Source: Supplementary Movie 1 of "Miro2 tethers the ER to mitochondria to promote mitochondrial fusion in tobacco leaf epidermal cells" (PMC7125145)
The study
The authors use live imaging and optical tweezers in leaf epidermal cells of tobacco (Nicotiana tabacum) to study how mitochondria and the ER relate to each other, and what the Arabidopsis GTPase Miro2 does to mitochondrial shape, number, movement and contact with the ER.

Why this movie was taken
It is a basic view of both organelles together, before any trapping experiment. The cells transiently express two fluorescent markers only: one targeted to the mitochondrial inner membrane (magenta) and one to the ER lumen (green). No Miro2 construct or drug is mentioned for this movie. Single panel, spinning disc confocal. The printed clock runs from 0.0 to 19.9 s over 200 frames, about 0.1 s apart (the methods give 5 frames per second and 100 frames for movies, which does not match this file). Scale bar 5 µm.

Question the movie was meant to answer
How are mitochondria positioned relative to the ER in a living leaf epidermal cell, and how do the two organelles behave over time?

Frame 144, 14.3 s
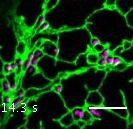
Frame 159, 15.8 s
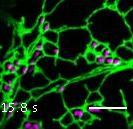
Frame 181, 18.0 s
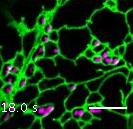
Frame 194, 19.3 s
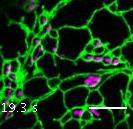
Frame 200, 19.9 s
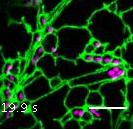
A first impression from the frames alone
Several mitochondria travel many micrometres as one compact convoy in an ER-bordered pocket. Seen: a tight mass already bordered by ER enters at 15.8 s, waits, then runs to the right-hand group after 18 s and finally resolves into three or four bodies. Its interior shows little ER signal, while ER borders the outside. Established: plant mitochondria are usually discrete and stop and go individually, as elsewhere in this field. Inference: something holds these together, such as mitochondrial adhesion, a shared ER or actin basket, or hydrodynamic packing in a narrow strand. Group transport at nearly the fastest speed in the movie is not explained by the background.

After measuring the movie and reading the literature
Packed mitochondria travel together beside the ER
In one tobacco leaf cell, one tight bundle of several mitochondria paused and then raced about 12 micrometres as a unit with endoplasmic reticulum on both sides, and the one lone mitochondrion it met seemed to join it.

Nothing in this movie tests what holds the mitochondria together or what drives them: there is no depth stack, no actin label and no flow tracer. What can be said concerns one convoy in one cell.

Plant mitochondria usually stop and go as separate small bodies. Here a compact magenta mass appears at the lower edge by about frame 155, lingers (1.0 µm in 1.3 s), then covers 12.2 µm in 2.0 s, about 6 µm/s by the printed clock. Its outline of 2-3 µm² is several times that of a typical separate body, and two to four lobes are usually visible from entry on. The exact number of members cannot be read. Of about four tight groups in the movie, only this one was tracked as a fast traveller; the right-hand group stays.

ER lies on both sides while the mass passes. Averaged about the convoy, two green bands flank a dark core, and the same positions 6 to 30 frames earlier lack that pair. The lower band overlaps the magenta edge and may be helped by a channel offset. Whether the ER travels, or closes round the mass as it passes, is unknown.

One lone mitochondrion on the route meets the mass at frames 187-188 and is not seen there by frame 192; the mass grows from 102 to 131 pixels. The brightness gain is larger than that body could supply, so joining is likely, not proven.

Groups also move in 2 of 4 mitochondria-only movies: a looser one in marker-only Movie 4, and two clusters in Movie 6, which carries a Miro2 mutant. Movies 5 and 7 show none in the stills viewed. None of these has an ER label, so the ER border stands at one case.

I favour a transient pack loosely corralled by ER and carried by streaming (about 50%). Adhesion between mitochondria is close behind, since lobes stay steady in part of the stall. Nearby ER hardly moves by eye, which counts against broad flow.

The source paper cites the movie only for close association and warns that correlated motion may be collisions; I looked at Figs 1-3, the supplementary text and review passages, and Fig. 4, a trapping bar chart by its caption, stayed unopened. The nearest opened work describes moving mitochondrial aggregates in dying lace plant leaf cells and clusters in Arabidopsis ER corrals. What is left as new is small: one fast, ER-flanked group and one apparent pick-up.

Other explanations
1. Direct adhesion or docking between mitochondria, moved as one cargo. For: compact outline in stall and run; steady peaks in part of the stall; joining on contact; clustering in friendly mutants. Against: changing lobes in the run; Movie 4 group separates, though it is looser. About 25%; can act together with a corral.
2. One large organelle (irregular mitochondrion or autofluorescent plastid). For: resolution is poor, one frame shows a single peak. Against: usually two to four peaks, ordinary mitochondrial colour and brightness. About 8%.
3. Members at different depths overlapping in projection. For: no z-stack. Against: common motion through a stall and run of about 35 frames with a steady outline. About 7%.
4. Stress or expression aggregate. For: transient expression; mobile aggregates in dying lace plant cells. Against: neighbours separate, ER dynamic. About 5%.
5. Other or mixed causes, about 5%. Splice or tracking artefact below 1%.

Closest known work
Nearest: PMC3118178 (opened in passages): lace plant leaf mitochondria form several small aggregates that still move, more sporadically and quickly than single ones. Same: moving mitochondrial clusters in leaf cells. Differs: early programmed cell death; no ER border or joining in the passages read.
PMC4585081 (opened in passages): Arabidopsis mitochondria nestle in ER polygons, move with ER, and cluster in ER corrals. Differs: no fast travelling corral in the passages read.
PMC13680970 (opened in passages): indirect carriage of organelles tested in N. benthamiana. Differs: population movement, not a packed group.
PMC9467644 (opened in passages): mitochondrial encounters and clustering in msh1 and friendly. Differs: mutants, no convoy or ER in the passages read.
PMC3953408 (opened): no keyword match for clusters or groups.
PMC4591342 (abstract listing only): mitochondria and a flow tracer share velocity profiles.
Left as new: one fast cluster with ER on both sides, and one apparent pick-up.

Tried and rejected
First area track contained clock digits; repeated with text masked. Peak counting gave no stable member number (1-4). Kymograph gave no usable ER flow speed. Greedy tracking misses fast bodies and was not used to rank speeds. ER strands already in place were checked only against earlier frames; later frames and other clusters were not used as controls. Channel offset was not measured. The same ER carried along versus new ER at each position could not be separated.

